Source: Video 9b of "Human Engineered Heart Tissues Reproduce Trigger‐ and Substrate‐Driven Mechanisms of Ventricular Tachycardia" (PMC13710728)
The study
The authors grow millimetre-scale tissues (about 4 mm long, a shaft with a head at each end) from human iPSC-derived cardiomyocytes and cardiac fibroblasts, and use optical mapping to ask which ventricular arrhythmia mechanisms they can reproduce.

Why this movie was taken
It belongs to the acquired long-QT experiments: a tissue from iPSC line 2 (Axol) in low-potassium, low-magnesium Tyrode's solution with the hERG blocker E-4031 (500 nM), under field pacing (apparently 1 Hz). Blebbistatin suppresses contraction. Top: voltage signal (dye RH-237), normalised 0-1, turbo colours (blue low, red high). Middle: phase calculated from that signal, turbo colours. Outlines mark detected wavelets: white kept, orange excluded by size or time criteria. Bottom: wavelet mask; circles would mark phase singularities (PS). Printed text gives time and the PS and wavelet counts. Recorded at 1000 frames/s, about 22 µm per pixel; the clock runs from 0.005 to 17.975 s. No scale bar. The 9b assignment rests on the file caption and layout.

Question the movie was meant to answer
How is electrical activation organised in space and time in this tissue, and do separate wavelets or phase singularities occur?

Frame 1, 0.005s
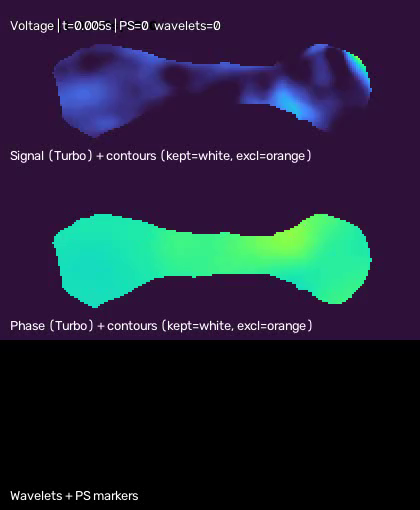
This tissue is a dumbbell-shaped strip of human iPSC-derived cardiomyocytes and cardiac fibroblasts, with a shaft joining a broad tapering head to a rounder one. In working myocardium, sodium current drives the upstroke, gap junctions pass excitation between cells, L-type calcium current sustains the plateau, and potassium currents, including hERG-carried IKr, restore rest. E-4031 blocks IKr, and low external potassium typically weakens IKr further and reduces IK1. Low magnesium can add to calcium entry. Together these should prolong action potentials and favour early afterdepolarisations, especially where repolarisation is uneven. The experiment asks whether paced activation stays one organised wave or breaks into separate wavelets or rotating waves around phase singularities.

At the start, most of the tissue is probably at or near rest, since RH-237 reports low voltage through both heads and the shaft. The higher patches, at the rounder head's outer rim and where its flank meets the shaft, could be residual or early local depolarisation, but edge noise in the normalised signal is as likely. Phase varies smoothly and narrowly from head to head, so neighbouring regions appear to be at similar points in their cycle, although phase estimates are least reliable at the recording's start. No wavelets or singularities are detected, and one frame cannot show propagation.

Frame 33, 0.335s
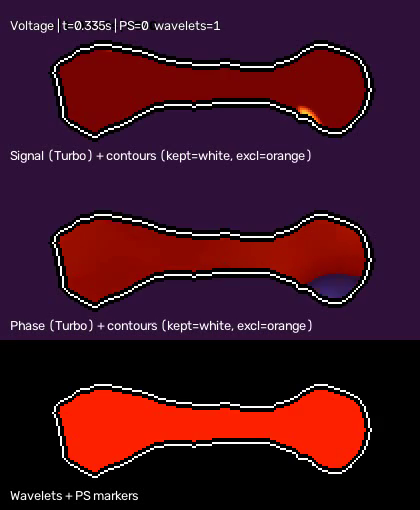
The tissue fires one coordinated action potential. Voltage stays low across most of it until about 0.215 s, then both heads and the shaft depolarise within roughly 60 ms and remain high at 0.335 s. Sodium current probably drives this upstroke and L-type calcium current holds the plateau. Field pacing that captures many sites at once, or rapid gap-junction spread, would both fit.

The pole of the rounder head on the shaft-junction flank's side leads: its voltage climbs from about 0.125 s, and its phase wraps into the next cycle first. This could be a local early site, perhaps with pacemaker-like diastolic depolarisation, though temporal smoothing and edge noise could mimic such a ramp. The neighbouring flank reaches plateau last, so its initial high patch, which faded early, was probably not early activation.

The single wavelet's growth from this pole partly reflects phase thresholding, because voltage was already high nearly everywhere by 0.275 s. With no singularities, this beat shows no sign of re-entry.

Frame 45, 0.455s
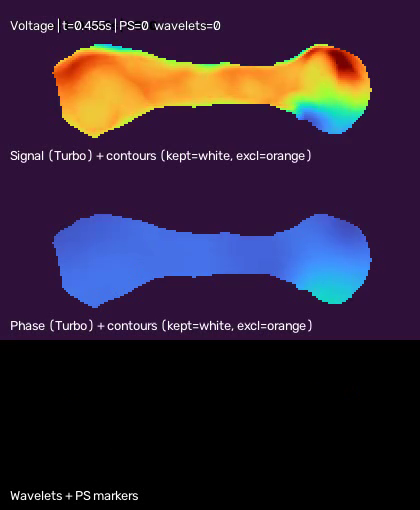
The tissue is beginning to repolarise, and unevenly. The rounder head's early-activating pole and the neighbouring flank fall first and are already low at 0.455 s, while the opposite side of that head stays near its peak. The shaft and most of the broad head decline slowly and remain well depolarised, with one outer corner lagging.

The pole's early recovery fits its early activation, but the flank reached plateau last and still recovers first, so activation order alone cannot explain it. Its action potential may be locally shorter, through less inward calcium current, more residual potassium current or electrotonic pull from the pole, though weak edge signal could contribute. A steep voltage gradient across one head could drive re-excitation, but no new upstroke or singularity appears.

The wavelet shrinks to islands in both heads, then disappears while much of the tissue is still depolarised, supporting the earlier view that its outline follows a phase window. The islands are late-phase remnants of one beat, not independent waves.

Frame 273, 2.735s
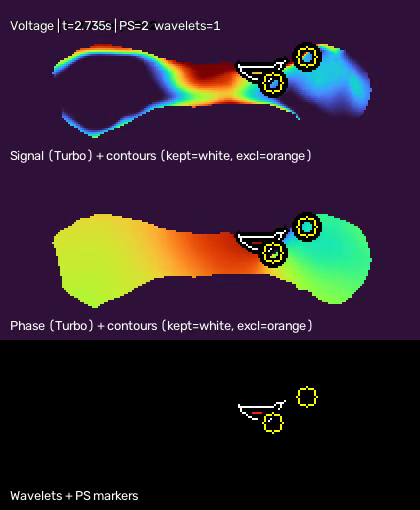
The tissue now fires about twice as often as it is paced, mostly as slow travelling waves. After the first beat the rounder head's early pole falls, then depolarises again to a peak near 0.7 s while the rest is still recovering, which resembles a local early afterdepolarisation. From about 0.9 s a focus inside the broad head fires from near rest, so automaticity or a delayed afterdepolarisation fits better there. Its wave crosses the shaft to the junction at roughly 10 mm/s, taking the tissue as 4 mm long; ventricular tissues in other work conduct near 21 cm/s (PMC6946709). Two more waves follow the same way, reaching the rounder head near 1.6 and 2.1 s. Around 1.25 and 2.25 s most of the tissue rises within about 60 ms, one and two seconds after the first upstroke, so field stimuli probably captured the recovered regions.

After 2.4 s the direction reverses. The rounder head's outer rim and early pole fire, and the wave moves inward and crosses the junction along the flank opposite that pole. The shaft's high voltage at 2.735 s, between two largely recovered heads, is therefore a new upstroke, not a prolonged plateau. One singularity has stayed at the junction since 2.555 s and a second at the tissue edge since about 2.615 s, so block of the other flank is likely.

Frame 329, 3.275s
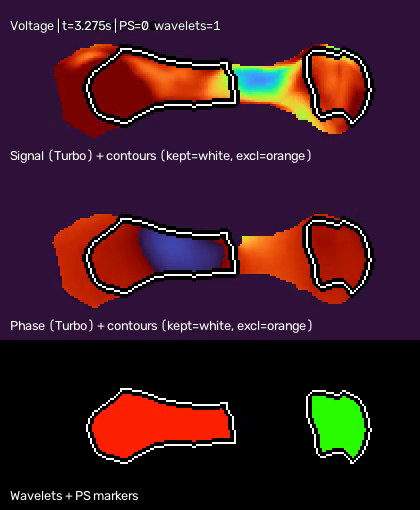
Excitation turns around the junction, the movie's first good evidence for re-entry. From the shaft it invades the broad head by 2.915 s. It also returns along the early pole's flank of the junction, fills the rounder head by 3.005 s, leaves by the opposite flank near 3.095 s and re-excites the shaft by 3.185 s. The junction singularity lasts until 3.245 s, and phase around it advances by about one and a half cycles from 2.675 s, while the edge one disappears; a real functional block there is likely. The circuit does not act alone: the early pole depolarises by 2.885 s, before the returning flank wave joins it near 2.975 s, so a local focus helps fill that head. The shaft repeats after roughly 0.4 s, faster than 1 Hz pacing.

By 3.275 s the circuit has broken. Within about 60 ms nearly all of both heads depolarise across a less depolarised junction, and no singularity remains. This comes three seconds after the first upstroke, so a field stimulus most likely excited the recovered heads and closed the excitable gap. The mask separates two regions, though the printed count is one.

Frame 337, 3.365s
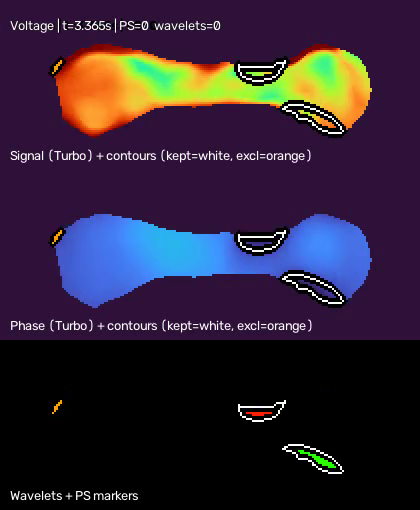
The tissue falls back into step, which supports the view that the circuit broke. No singularity appears. Phase advances from the mid-shaft toward the broad head and the junction, and from within the rounder head toward its rim and the junction, so the junction's flanks are last. By 3.365 s, phase spans only a narrow range from head to head, leaving little gradient to sustain rotation.

The junction cells depolarise only to about mid-level while the shaft and rounder head are already falling. This suggests a weak response in incompletely recovered tissue, or electrotonic current through gap junctions from depolarised neighbours; both probably drain voltage differences between regions. The broad head peaks later and stays higher. Much of the tissue drops to mid-level within about 90 ms, without the long plateau of the first beat, perhaps because inward current had not fully recovered.

The shrinking wavelets are trailing remnants of this convergence, not new waves. Whether cells repolarise fully or are re-excited from mid-level is still open.

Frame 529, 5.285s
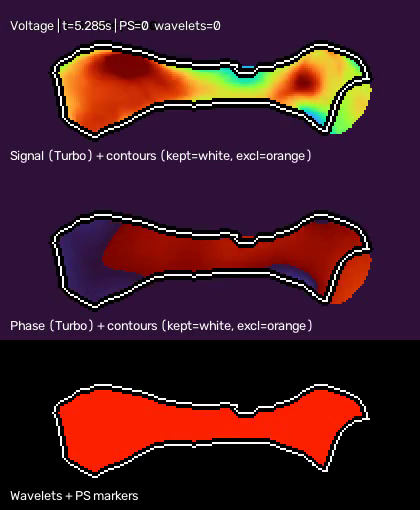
The tissue's return to step is brief: it fires again from local sites, then a wave circulates in the broad head until one shared beat resets it. Both heads first recover while one edge of the shaft stays near mid-level. From beside the broad head's neck excitation restarts near 3.6 s, fills that head by 3.695 s and reaches the rounder head by 3.785 s, so this is renewed excitation, not a plateau. Low voltage nearly everywhere at 3.995 s answers the open question: the cells do repolarise. Both heads then fire from their outer ends by 4.145 s. The rounder head's mid-level voltage at 4.325 s is the tail of that beat, and almost nothing new rises near 4.25 s, when a stimulus would fall on incompletely recovered cells.

From 4.475 to 5.075 s a singularity sits at the broad head's outer edge. Voltage rises on the early pole's side near 4.53 s, the opposite side near 4.65 s, the outer end near 4.8 s, and the first and opposite sides again near 4.87 and 5.0 s. Phase around it turns about one and a half times, which supports brief re-entry, although amplitude is low and the core lies close to the edge.

By 5.285 s both heads are high and the singularity is gone. This is five seconds after the first upstroke, so a 1 Hz stimulus probably captured the tissue and erased the circuit.

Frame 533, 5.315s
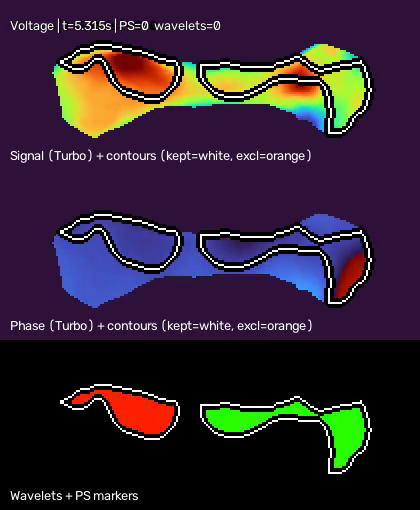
The tissue is passing the peak of a shared depolarisation and beginning, unevenly, to repolarise; it has not broken into two independent waves. Within 30 ms, phase advances past its wrap almost everywhere. Voltage slips at the broad head's outer end while the cores of both heads stay high, and the shaft beside the notch still rises slightly. The two wavelets are therefore probably the late-phase remainder of one beat, although the printed count remains zero. No singularity appears.

The broad head's outer end and one junction flank wrapped first, whereas the rounder head's outer pole is last. That flank is losing voltage from an already low level, which fits early recovery there, as in the first beat, or a weak response with electrotonic drive from neighbours. The near-simultaneous timing supports paced capture, because the waves seen earlier crossed the shaft at only about 10 mm/s and would need some 0.4 s for about 4 mm. The uneven recovery could leave a substrate for later block, though none is shown here.

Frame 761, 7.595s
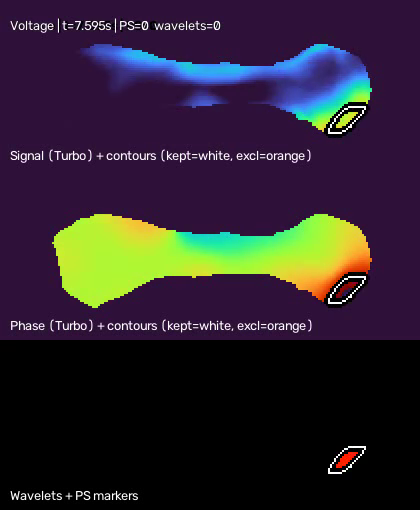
The tissue fragments again into rotating waves, is reset by another shared beat, and is now almost quiet apart from the rounder head's flank-side pole. After the shared beat the shaft recovers by 5.705 s while both outer ends are depolarised, with a singularity at the rounder head. Activity at 6.095 s lies along one side of the broad head; by 6.455 s that head is largely low and the rounder head's rim is high. The heads are therefore poorly coupled in time.

From 6.365 to 7.145 s a wave turns about twice in the broad head: it runs along one side, crosses to the other, passes the outer end and returns near 6.9 s. A second singularity near the neck turns the opposite way, so the two form a figure of eight along a lengthwise line of probable functional block. Voltage is often only mid-level, but its crests follow the phase.

At 7.265 s both heads depolarise together, about seven seconds after the first upstroke, so a stimulus probably captured them; the paired singularities vanish. By 7.595 s most cells have recovered. The pole has not: it stays near half-maximal while that head's core reaches rest, then rises again about 0.3 s after the beat. This resembles its second hump after the first beat and suggests a local early afterdepolarisation, though edge noise could contribute.

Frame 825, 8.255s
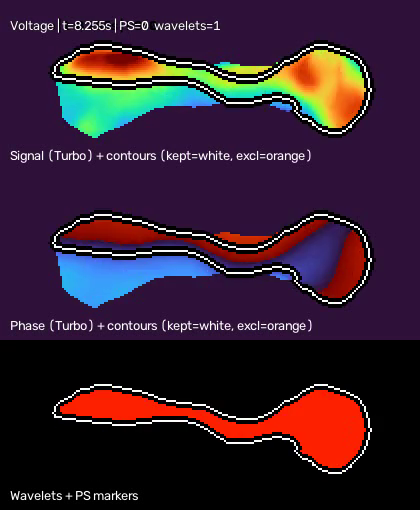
The tissue is firing two rapid, uneven activations about 0.4 s apart, the interval seen during the earlier circuit. The rounder head's early pole now appears to start a real wave, making edge noise less likely: phase advances along the outer rim by 7.715 s, then through the head toward the junction by 7.805 s. The broad head depolarises separately from its outer end, and the last activity lies along the opposite side of the shaft at 7.925 s.

By 8.135 s the broad head's outer end and one side fire again; the crest reaches its other side by 8.255 s, with the rounder head also high. This crosswise delay again suggests slow or blocked conduction. The spacing is too short for 1 Hz pacing alone to explain both beats, so afterdepolarisation-driven beats or re-entry probably contribute.

A singularity persists at the rounder head's shoulder from 7.805 to 8.135 s, consistent with a wave pivoting there. However, that head's core now leads its rim, reversing the previous order, so stable rotation is unlikely. The single long wavelet spans both heads without showing that one continuous front connected them.

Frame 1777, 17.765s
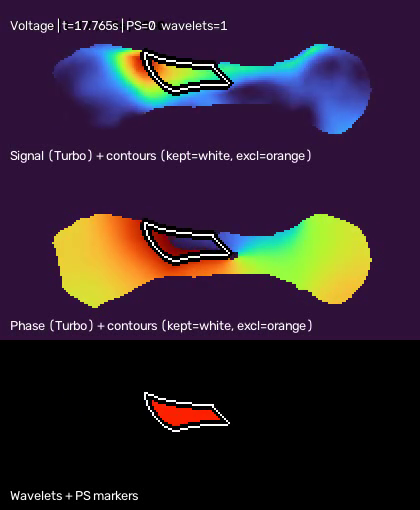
The tissue has stayed electrically disorganised for the past nine and a half seconds, and a localised wave now runs along one flank of the shaft while both heads are near rest. In that time the broad and rounder heads fire about every 0.42 s, well above 1 Hz, and singularities are present in about two-thirds of the sampled moments, never more than three at once. Shared upstrokes recur about a quarter-second past the whole second, strongly at 9, 11, 12, 14 and 15 s and only partly at 10, 13 and 16 s, as intermittent capture of a 1 Hz stimulus would give. The longest rotation makes about three turns from 13.205 to 14.705 s around the shaft and junction, along the route of the 3 s circuit. It survives the 14.25 s beat, whereas the 9.25 s beat clears its singularity.

The present wave started near the junction at about 17.585 s, after the tissue had gone quiet, and travels toward the broad head at roughly 1 cm/s. Voltage peaks at that head's neck, and a mid-level tail reaches back along the flank opposite the early pole to the rounder head's shoulder.

Nearly all phases have met in the shaft since about 17.555 s, a singularity despite the printed count of zero. The opposite flank is still low and behind in phase, so excitation could turn and return through it.

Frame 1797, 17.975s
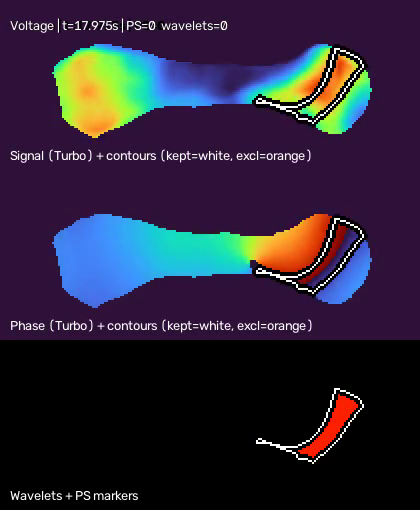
The tissue ends the recording with its two heads excited one after the other and the shaft between them recovering. The flank wave did move into the broad head, but that head's outer end was already depolarising by 17.825 s, so a second site probably helped fill it by 17.885 s.

The phase wrap also crosses to the shaft's opposite flank by 17.855 s and reaches the junction by 17.975 s, with only mid-level voltage. The point where phases meet persists, shifting from mid-shaft to that flank's edge at the junction, and phase around it has advanced by about three-quarters of a cycle since 17.555 s. This strengthens the case for a partial turn around functional block, although no singularity is counted and no circuit closes.

The rounder head fires from its flank-side pole and outer rim, then inward toward the junction, repeating its earlier sequence. It starts rising before the turning phase arrives, and falls outside the quarter-second mark at which the shared beats recur, so a local afterdepolarisation or automatic focus is likelier than re-entry or pacing. Separate sources and local delay together probably keep the heads out of step, though phase is least reliable here.

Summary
In this tissue, cardiomyocytes joined by gap junctions should pass excitation as one wave, while potassium currents restore rest. E-4031, low potassium and low magnesium weaken or unbalance that recovery, probably leaving cells excitable at different times.

The first beat is coordinated: both heads and the shaft depolarise within about 60 ms after 0.215 s, then repolarise unevenly by 0.455 s. From about 0.9 s the heads fire on average about 2.3 times a second, although pacing is apparently 1 Hz. Three slow waves (about 10 mm/s) run from the broad head to the rounder head, then one returns and turns about one and a half times around the junction until 3.245 s. Further rotations follow in the broad head (4.475–5.075 and 6.365–7.145 s), and a three-turn one around the shaft and junction (13.205–14.705 s). Between them come shared beats, near 1.25, 2.25, 3.27, 5.27 and 7.27 s and again near 9.25, 11.25, 12.25, 14.25 and 15.25 s. The recording ends with a flank wave entering the broad head while the rounder head fires separately.

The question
Yes: separate activation and phase singularities both occur, alternating with near-synchronous beats. Shared upstrokes recur at a 1.00 s period, about a quarter-second past the whole second, as intermittent field capture predicts. In the study's control movie, each field-paced beat rises across the tissue within about 16 ms, every second. Shared beats often clear singularities (3.275, 5.285, 7.265, 9.275 s) but not always: the 14.25 s rotation survives. Singularities are present in more than half of sampled moments, up to three at once, in all regions. Several last long enough for phase to turn one and a half to three times, at roughly 0.4–0.5 s per turn, so brief re-entry is well supported; none is sustained through the recording. Detected wavelets are weaker evidence, because outlines follow a phase window, often mark late remnants of one beat, and disagree with printed counts (0 at 5.285 s despite an outlined region). Focal firing also contributes, as from the broad head near 0.9 s. Whether it comes from afterdepolarisations or automaticity, and exactly when stimuli fall, stays unresolved without a pacing trace.

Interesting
1. The rounder head's flank-side pole is a recurrent early site (0.125, 2.885, 7.595 and about 17.85 s). After the first and the 7.27 s beats it shows a second depolarisation 0.3–0.45 s later while that head's core is low, which suggests a local early afterdepolarisation. Low potassium evoked early afterdepolarisations in some LQT1 iPSC-cardiomyocytes, though not in wild-type cells (PMC5483019). Confidence is moderate, since edge noise can distort weak signal. Test with microelectrode recording there, and with L-type calcium channel block, unpaced mapping or local ablation.

2. The junction of shaft and rounder head hosts a circuit with the same route and direction near 3 and 14 s, and a partial turn at 17.975 s. The widening could create source–sink mismatch, or fibroblasts and sparse connexin 43 could slow conduction. Confidence is moderate to high for the location, low for the cause. Test by varying junction geometry and by matching maps of repolarisation, fibroblasts and connexin 43.

3. The broad head supports rotation around a lengthwise line of apparent block, including a pair of opposite turns (6.7–7.1 s). Conduction near 1 cm/s, against about 21 cm/s in other ventricular tissues (PMC6946709), would let a circuit fit within a millimetre-scale head. Hypokalaemia is known to slow conduction (PMC7887296), and weak transverse coupling could add to it. Confidence is moderate, because signals were partly weak. Test with longitudinal and transverse point pacing, before and after drug washout, plus alignment staining.

